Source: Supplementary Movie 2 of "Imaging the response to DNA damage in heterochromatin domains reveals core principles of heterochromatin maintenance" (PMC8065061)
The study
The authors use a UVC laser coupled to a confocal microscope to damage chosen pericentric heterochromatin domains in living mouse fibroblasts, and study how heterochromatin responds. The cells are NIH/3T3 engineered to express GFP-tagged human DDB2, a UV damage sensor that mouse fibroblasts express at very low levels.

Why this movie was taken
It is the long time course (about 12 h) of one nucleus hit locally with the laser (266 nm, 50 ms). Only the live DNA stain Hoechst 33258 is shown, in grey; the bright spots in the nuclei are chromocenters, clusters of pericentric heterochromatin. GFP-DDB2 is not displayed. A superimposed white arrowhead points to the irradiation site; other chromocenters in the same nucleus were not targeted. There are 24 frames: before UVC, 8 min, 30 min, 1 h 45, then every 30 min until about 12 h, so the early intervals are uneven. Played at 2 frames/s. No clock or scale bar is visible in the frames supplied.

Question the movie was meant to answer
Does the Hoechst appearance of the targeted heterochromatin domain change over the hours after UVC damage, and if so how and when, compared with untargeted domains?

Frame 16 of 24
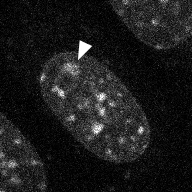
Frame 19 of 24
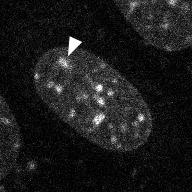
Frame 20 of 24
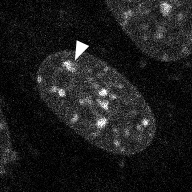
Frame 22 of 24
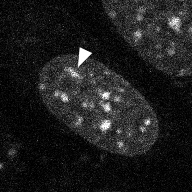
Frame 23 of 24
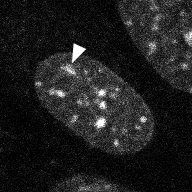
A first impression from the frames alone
The damaged domain narrows in one step after about 8 h in the open state. Seen: the domain is a broad grainy patch through 8 h 15. By 8 h 45 it is a narrower, brighter body with a core toward one end and a fainter tail, and it stays narrow to the end of the movie. Untargeted chromocenters hardly change across that step. Known: chromocenters in other mouse fibroblasts can switch sharply between open and compact states (PMC7163299). Inference: closing may be a threshold collapse, reached once too few lesions or bound repair factors hold the chromatin open, rather than refolding in step with repair. The long lag followed by a quick step would then be a form of hysteresis. This is one nucleus sampled every 30 min, and a small rotation could exaggerate the step.

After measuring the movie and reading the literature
Damaged heterochromatin regains a bright core after eight hours
In one UV-damaged heterochromatin patch (1 of 1 nucleus filmed for 12 h), a bright narrow core appeared quite suddenly at about 8 to 9 hours, but the outline of the patch did not collapse at that time, so the movie does not show the patch snapping shut.

The movie follows one mouse fibroblast nucleus in which one chromocenter was hit with a UVC laser, so every statement here is about 1 of 1 damaged domain. The first reader saw the opened domain stay broad for about eight hours, then narrow in one interval, and proposed a threshold collapse with hysteresis. Two tests this needs, 3D volume and DDB2 in the same nucleus, cannot be run here. A third, width at a fixed level, came out against a whole-domain collapse.

What is seen. After registration on the untargeted part of the nucleus, half-maximum width across the patch drops from 10.5 to 6.2 px between 7.75 and 8.25 h and stays narrow in all eight remaining frames. A step at 8 h is significant in most versions starting at 2.75 h, less reliably when only later frames are used. Peak brightness makes its largest rise in the next interval. So a bright, narrow core does appear quickly.

The footprint behaves differently. Width at fixed levels of 0.5 and 0.7 above nucleoplasm goes only from 12.4 to 10.7 and 11.2 to 9.5 px over frames 16-18, with no step at 8 h. Area above 1.7 times nucleoplasm lost most of its excess before 4 h and does not drop late. By half-peak area the patch was already small, though faint, at 5.75 h. Half-maximum width depends on the peak, so a brightening core inside a little-changed patch reads as a collapse (inference).

Artefact remains possible. These are single sections, in-plane signal varies threefold, and three of four untargeted chromocenters show one unusual change at frames 17-18, in differing directions. None of their widths steps at 8 h. The only other movie ends at 22 min.

The paper reports recompaction over hours and plots a fall, a plateau from about 4 to 7 h and a further fall. Supplementary Fig. 4h shows mean GFP-DDB2 already low by 4-5 h and not falling near 8 h, which gives no support to DDB2 crossing a level just before closing. Averages of 5-11 cells cannot exclude cell-specific timing, and other factors are untested. The nearest mechanism paper opened, PMC7163299, infers 'digital' states from an activator dose response in fixed cells, not from closing in time.

Verdict: late core brightening is real in this recording and belongs to the recompaction already reported. Its abruptness is suggestive in one domain; whole-domain collapse is not supported, and hysteresis is untested.

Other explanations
1. True threshold collapse of the domain with hysteresis (the reader's), about 10%. For: half-max width and peak change within 1-2 intervals, lasting 8 of 8 frames; chromocenters resemble collapsed globules (PMC7163299). Against: no fixed-level step at 8 h; footprint mostly lost before 4 h; small patch already at 5.75 h. Mean GFP-DDB2 is near its floor by 4-5 h and flat or slightly up through 9 h, so DDB2 is not seen crossing a level just before closing; lesions and other factors untested. Hysteresis needs opening and closing thresholds; neither is measured.

2. Small tilt or focus change, about 15%. For: single 2D sections, x40/0.6 objective. At 17-to-18, 3 of 4 untargeted chromocenters have an unusually large change in one metric: CCa peak +0.50 (z 2.45, rank 2 of 18), CCc excess (z 2.44, rank 1), CCd minor SD (z 3.2, rank 1). Against: directions differ between them; half-max width step comes at 16-to-17; CCa and CCb widths show no step (p 0.86, 0.29), CCc steps at 4.0 h (p 0.006) and CCd at 6.0 h (p 0.06), not at 8 h; the core persists.

3. Another compact chromocenter entering the patch, about 5%. For: core at one end. Against: no incoming spot in registered crops; out-of-plane arrival not excluded.

4. Display scaling or bleaching: unlikely; values are normalised to nucleoplasm and controls have no common step at 8 h.

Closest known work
Nearest: PMC8065061 (source, opened). Same cells, same event; slow recompaction as a mean, with plateau and late fall plotted. Left as new, in 1 of 1 domain: a bright core appears at 8-9 h without a matching step in footprint.

PMC7163299 (opened): 'digital' chromocenter compaction inferred from dose response to dCas9-VPR in fixed cells; about opening, not closing in time after UV. Notes substructures may decondense individually.

PMC9201110 (opened): same group's methods paper; decompaction in first 30 min, no late kinetics found.

PMC9458887 (opened): accessibility of repair proteins; nothing on closing kinetics in passages read.

PMC6949026 (search result only): local decompaction at replication and repair synthesis.

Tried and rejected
- My first draft said no step was significant. It had tested area, peak and SD but not cross-width, the reader's actual claim; running that gave a significant half-max step, so the statement is withdrawn and narrowed.
- Whole-domain collapse: rejected because fixed-level width and area have no step at 8 h.
- Other step tests: p 0.06-0.17 for area, peak, minor SD and half-peak area, breaks scattered 6.0-8.5 h; integrated excess p 0.045-0.095, breaks 4.0 or 7.0 h. Single-step BIC favours a step for peak (by 7.0) but not half-peak area; controls also often prefer steps.
- Shared focus change at 8 h: controls do not step together, local tilt stays open.
- Whole-nucleus mask in early frames merged neighbours; first measurement script crashed.
- Later frames of Movie 1 discarded.
- Searches for one-step closing or hysteresis found no report.

